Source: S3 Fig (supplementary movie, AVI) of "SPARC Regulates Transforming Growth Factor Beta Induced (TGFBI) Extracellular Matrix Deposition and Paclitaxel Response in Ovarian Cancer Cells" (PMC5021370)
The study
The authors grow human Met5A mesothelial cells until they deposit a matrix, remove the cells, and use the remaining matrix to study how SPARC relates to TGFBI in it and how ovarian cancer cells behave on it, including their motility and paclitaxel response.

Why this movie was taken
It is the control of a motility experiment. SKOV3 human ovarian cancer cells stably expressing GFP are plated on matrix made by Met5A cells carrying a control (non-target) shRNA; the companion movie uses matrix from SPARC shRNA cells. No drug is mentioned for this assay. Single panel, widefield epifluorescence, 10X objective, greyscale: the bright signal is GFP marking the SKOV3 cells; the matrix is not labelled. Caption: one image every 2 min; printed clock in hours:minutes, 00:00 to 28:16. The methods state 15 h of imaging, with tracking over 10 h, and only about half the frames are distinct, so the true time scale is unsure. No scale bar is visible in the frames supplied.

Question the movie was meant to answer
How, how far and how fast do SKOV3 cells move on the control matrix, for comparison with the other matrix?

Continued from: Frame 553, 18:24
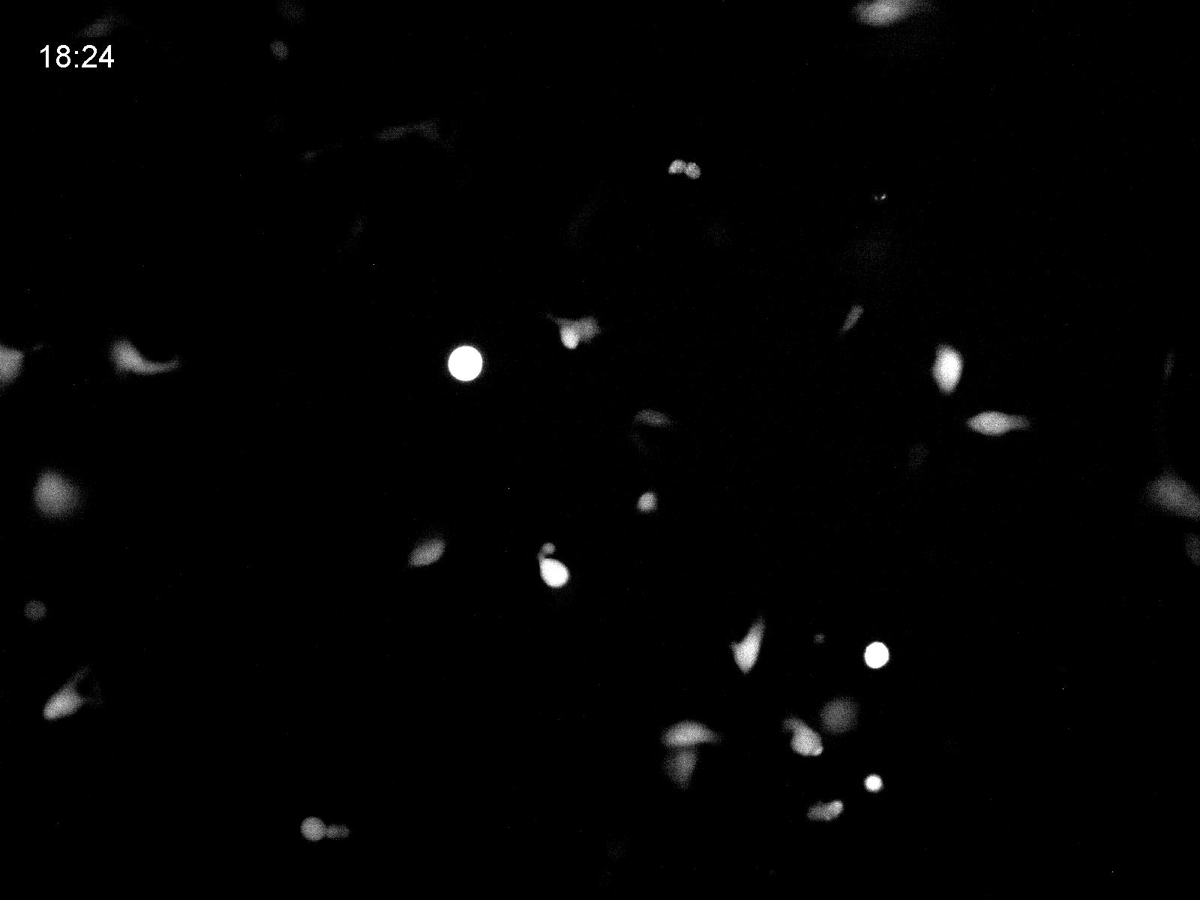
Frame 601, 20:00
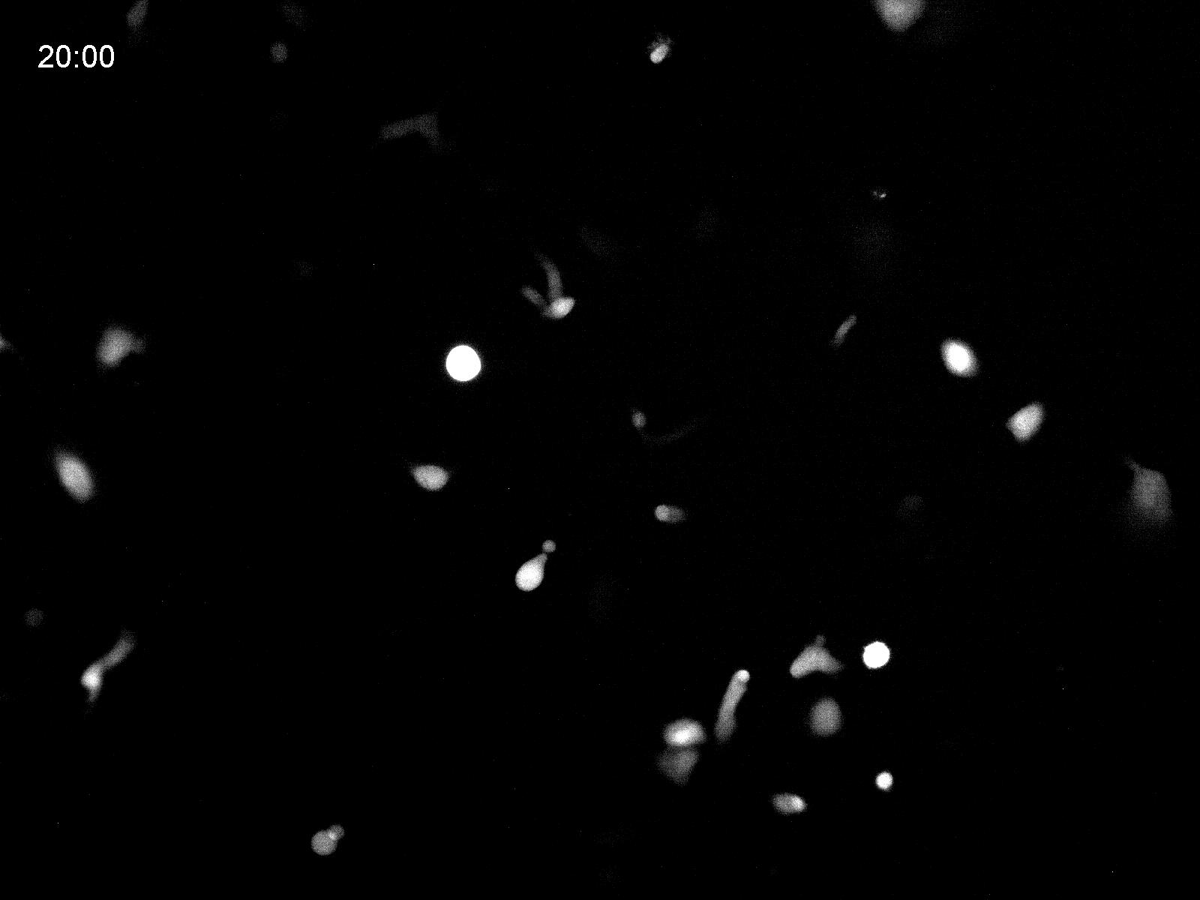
The SKOV3 cells are mainly migrating in this interval, with one probable death and no clear new division. The two former sisters show how flexible polarity is. The lower one reaches sideways, withdraws that arm by 19:28, then spreads a lamella upward and pulls its body into it, ending as a crescent level with its sister's start. It now touches the stationary speck, without proof of uptake. The sister grows a long process downward and shifts into it, so the two pass each other. This fits actin-driven protrusion followed by myosin-driven rear contraction.

The lower of the two separated cells at the right advances about one body length in the same way. The cell left of the teardrop keeps its steadier course, about two body lengths upward. The teardrop's body swings away while its small terminal body stays put and the neck stretches, suggesting an anchored tether more than a free bleb.

The loosened upper-centre cell has three or more unequal bodies by 18:32 and never re-spreads, so apoptosis now fits better than division. Its granular remains drift several cell lengths toward the edge of the field, probably passively. The large isolated round cell remains fixed.

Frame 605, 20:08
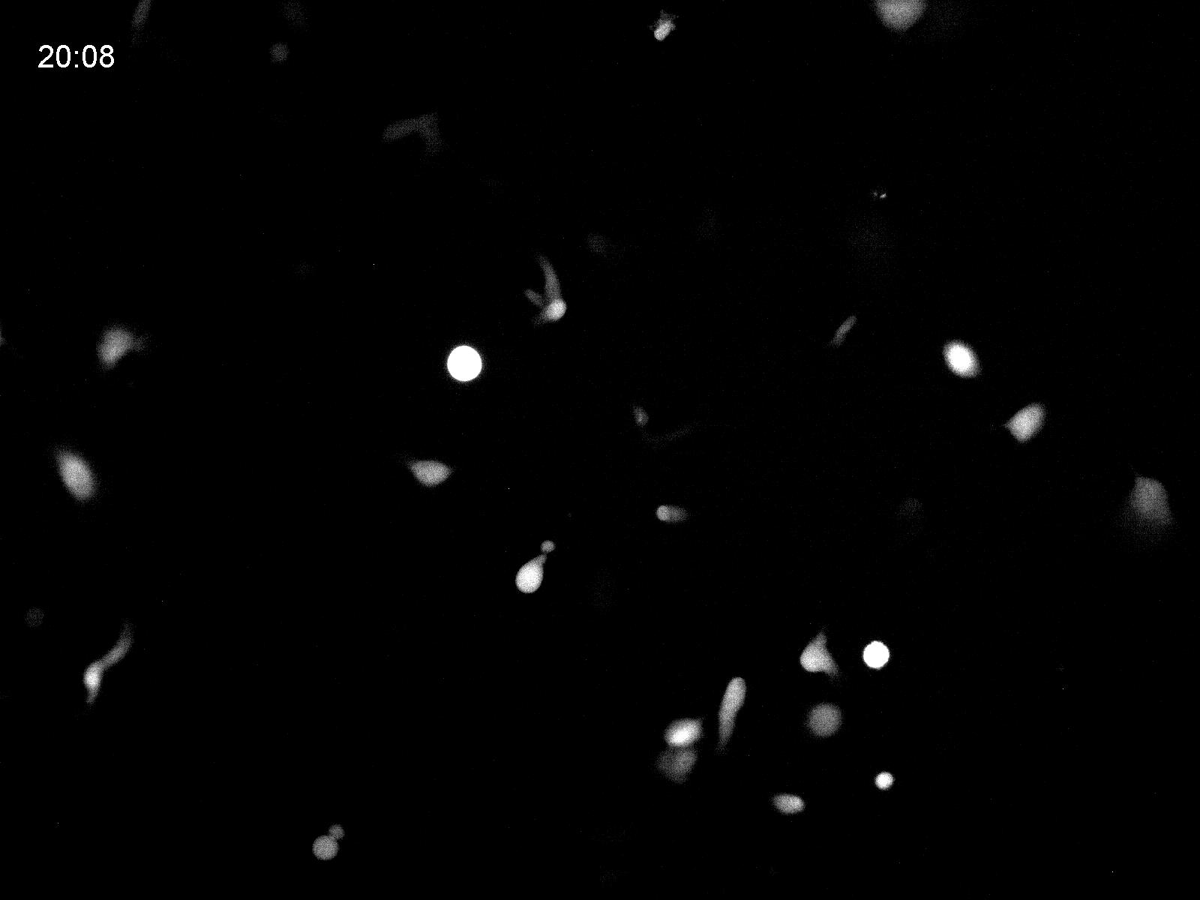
The SKOV3 cells are contracting and reshaping over these eight clock minutes, with little net travel. The crescent-shaped cell beside the round cell at the lower right draws in its outer arm and gathers into a compact triangle, keeping a point at the speck and a short tail. Myosin pulling on a released adhesion would explain this. The speck can no longer be told apart from the point, but the cell could simply overlie it, so uptake remains unproven.

The elongated cell nearby loses its bright terminal knob into a smooth outline as its other end narrows, probably a bleb or thickened tip being reabsorbed. The dim oval below the crescent rounds up, which could be ordinary contraction or early mitotic rounding. The pronged cell above the large round cell also compacts its body while its two arms persist.

The teardrop's small terminal body stays put, still consistent with an anchored tether. The granular debris drifts about a cell length, and the large isolated round cell stays almost fixed.

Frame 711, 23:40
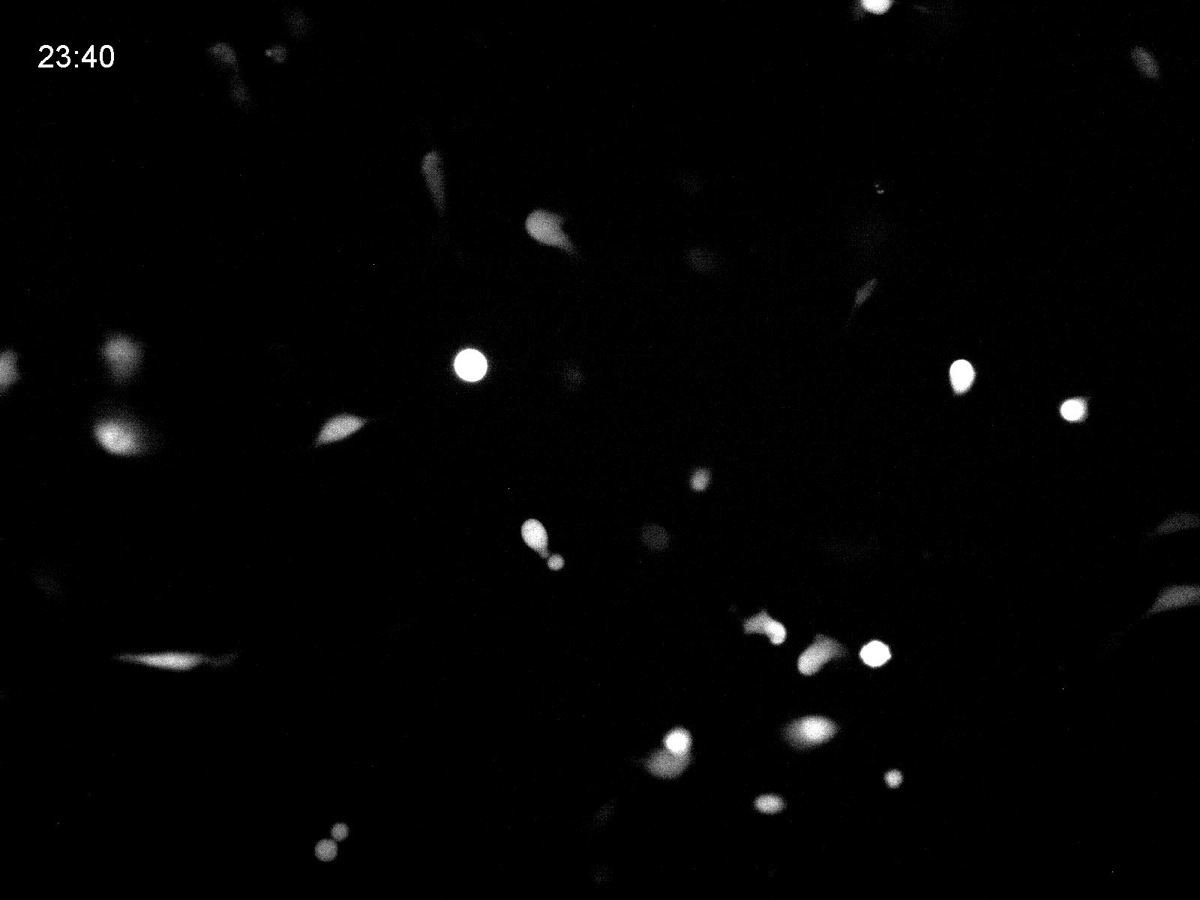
The SKOV3 cells keep crawling and re-polarising, and the two former sisters at the lower right show how temporary their contacts are. They send processes toward each other, lie side by side by 22:32, pull their trailing ends in together by 23:04 and are apart again by 23:40, without fusing or moving as a pair. While both are away, the stationary speck reappears, so the crescent cell probably only covered it and did not take it up.

At the left, the spindle cell forms a V of competing arms, then loses one and stretches along a new axis, as if one front had won. The cell left of the teardrop continues its steadier run, about two body lengths. The teardrop swings more than a right angle around its nearly fixed terminal body, strengthening the tether reading.

The dim cell that had rounded below becomes oval, undivided, weakening mitosis. The upper T-pair cell rounds, but its division is unproven. The lower-right round cell's margin becomes angular, perhaps from blebs or late attachment.

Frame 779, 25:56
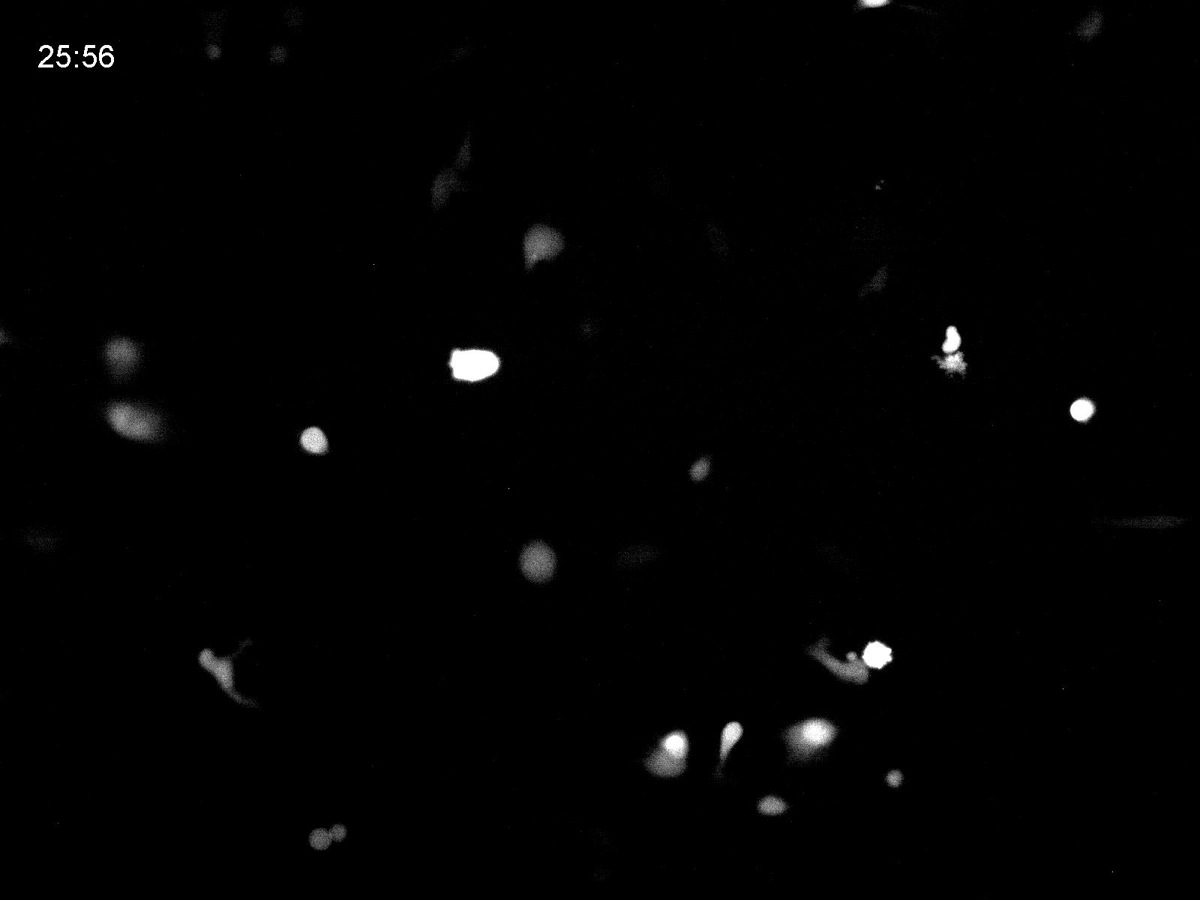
Division and re-spreading reshape the SKOV3 population in this interval. A strongly GFP-positive round cell left of centre, probably the long-fixed one, blebs violently by 24:00, then settles into an elongated, smoother shape. This fits blebbing cytokinesis, although saturation hides any boundary between daughters.

The teardrop cell contracts onto its anchored terminal body, merges with it by 25:12 and flattens into a wide disc. The two were evidently one continuous cell, now gripping the matrix better; it dims more than the general display dimming, as thinning would predict.

One right-hand bright cell becomes knobbly, then breaks by 25:56 into a two-lobed body and a ragged mass, through either apoptosis or blebbing division.

One former sister crawls about three body lengths away, while the other flattens against the round cell as its bright knob shrinks. The cell left of the teardrop ends its run by rounding up, possibly before mitosis. The left spindle cell draws in its tail and branches into competing arms.

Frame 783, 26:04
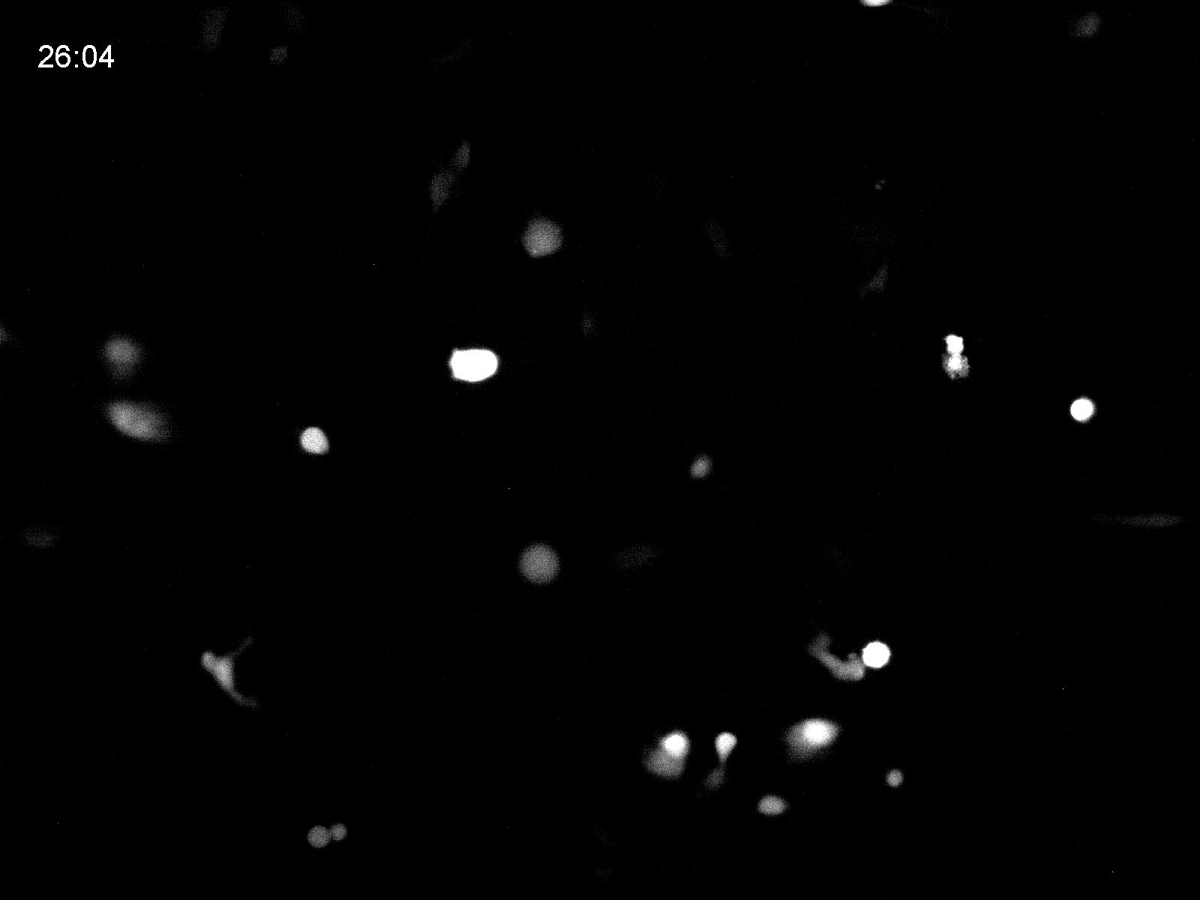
The SKOV3 cells rework their cortex and edges over these eight clock minutes but barely travel. At the right, the broken-up bright cell is the most active: its two-lobed body tilts, then shortens, while the ragged mass beside it gathers into a tighter, brighter clump. Such fast reshaping shows a contractile, blebbing cortex, but still does not separate apoptosis from a blebbing division.

The lower-right round cell loses its angular outline and becomes smooth again. That favours transient blebs, retracted by cortical actin and myosin, over the late attachment suggested earlier. Its flattened neighbour hooks its far end upward as its knob fades further.

The pin-shaped cell nearby rounds its head and expands its tail into a dim, flat foot across a narrow neck, probably a new lamella gripping the matrix. In the upper centre, a dim cell withdraws its single point and becomes round, possibly before mitosis. The strongly GFP-positive elongated cell keeps its shape, so its division remains unproven.

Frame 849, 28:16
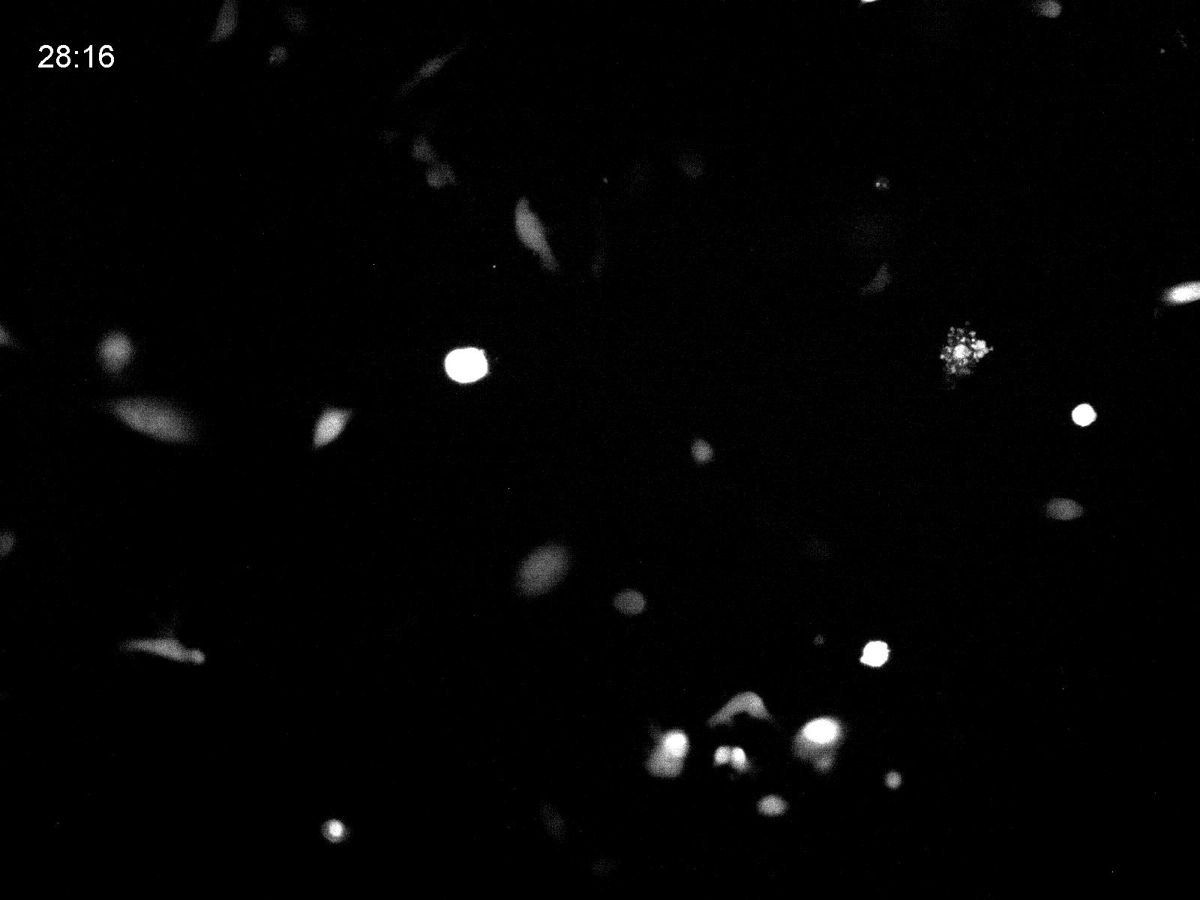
The SKOV3 cells end the movie still migrating and re-polarising, while one probably dies. At the right, the broken-up bright cell never resolves into daughters: it disperses into a widening cloud of small bodies by 28:16. Apoptotic fragmentation now fits better than blebbing division, though without a death marker.

The strongly GFP-positive, long-fixed cell shortens again, from about one and a half times as long as wide to only 1.2 times by 28:16. No daughters separate, which weakens the cytokinesis reading: it may have failed to divide, or two daughters may still be pressed together.

The flattened cell leaves its round neighbour, narrows into a spindle by 27:12 and ends arch-shaped about two body lengths away. The pin-shaped cell instead sends out a long process by 27:32, then folds and retracts it, hardly travelling; its final two-lobed shape is not proof of division, since a similar one at 26:48 was transient. The left spindle cell resolves its competing arms into one main axis and shifts along it.

The round upper-centre cell and the compact cell that had ended its run both elongate undivided, so their suspected mitotic rounding was probably a pause between polarised states. For this control matrix, such reversals mean path length will often exceed net displacement.

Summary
SKOV3 cells on this control matrix crawl mostly as individuals, through protrusion, grip and rear retraction, presumably driven by actin, integrin adhesions and myosin, none of which is labelled. At 00:00 many are compact; by 03:32 they follow separate paths. Processes extend and withdraw within minutes, but bodies advance slowly and often reverse. A small lower-right cell shows a whole cycle at 10:04–10:52: rounding, spreading a lamella, then pulling its body into it.

Division interrupts migration. Cells divide at the right by 05:32, at the left by 07:48 and at the lower right by 13:12; the left daughters re-spread and move apart by 09:32. Others become two-lobed and then compact into one body again, at the top left (05:28–06:12) and the left edge (13:32–14:04), so lobing alone does not prove division. Contacts between cells usually break, as with two former sisters that meet at 22:32 and part by 23:40. Three cells probably die: one fragments by 14:24, an upper-centre spindle cell rounds at 17:48, comes loose at 18:20 and breaks up by 18:32, and another fragments between 25:56 and 28:16. Drifting debris is not motility. Several suspected mitotic cells elongated undivided, so rounding was often a pause between polarised states.

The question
The movie answers this partly. How is clear: single, mesenchymal-like crawling with frequent re-polarisation (10:04–10:52, 18:16–20:00). How far varies widely. The steadiest cell, left of the teardrop cell, covers just under five body lengths between 15:30 and 20:00, and about two and a half more by 23:40, while others barely move and the large round cell stays fixed. How fast is only relative: about one body length per clock hour for that cell, slowing slightly after 20:00, and less for many. If the roughly 425 distinct images were taken every 2 min, as the caption says, they span about 14 h, close to the stated 15 h; the printed clock may then run at twice real time and true speeds be twice as high, but this is a guess. Without a scale bar I cannot give micrometres per hour. Tracking must handle divisions, deaths and drifting debris, and this movie alone cannot show any effect of SPARC.

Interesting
1. The teardrop cell swings around a nearly fixed terminal body (20:00–23:40), then contracts onto it and flattens from about 25:12. One strong adhesion may seed later spreading. I am fairly confident of the tether, less of its cause. Test with paxillin or integrin reporters and laser-cutting of the neck.

2. Retracting cells leave pieces of themselves on the matrix. A new speck appears at the tip of a recoiling arm at 11:12 and is still there hours later; another stays behind when the left spindle cell draws in its tail at 15:28. Both fit membrane and cytoplasm torn off at firm adhesions, with fairly good confidence. An older, separate speck beside the lower-right round cell was later reached by other cells' processes and outlasted the contacts; whether such remnants guide cells is unknown. Test with membrane and integrin dyes and contact frequencies against random sites.

3. The large round cell stays unspread for over 20 clock hours, blebs violently from 23:48, elongates, then is nearly round again by 28:16 with no separate daughters visible. It could have failed to divide, be arrested or be dying; confidence is low. Test with H2B, FUCCI and caspase reporters at lower exposure.

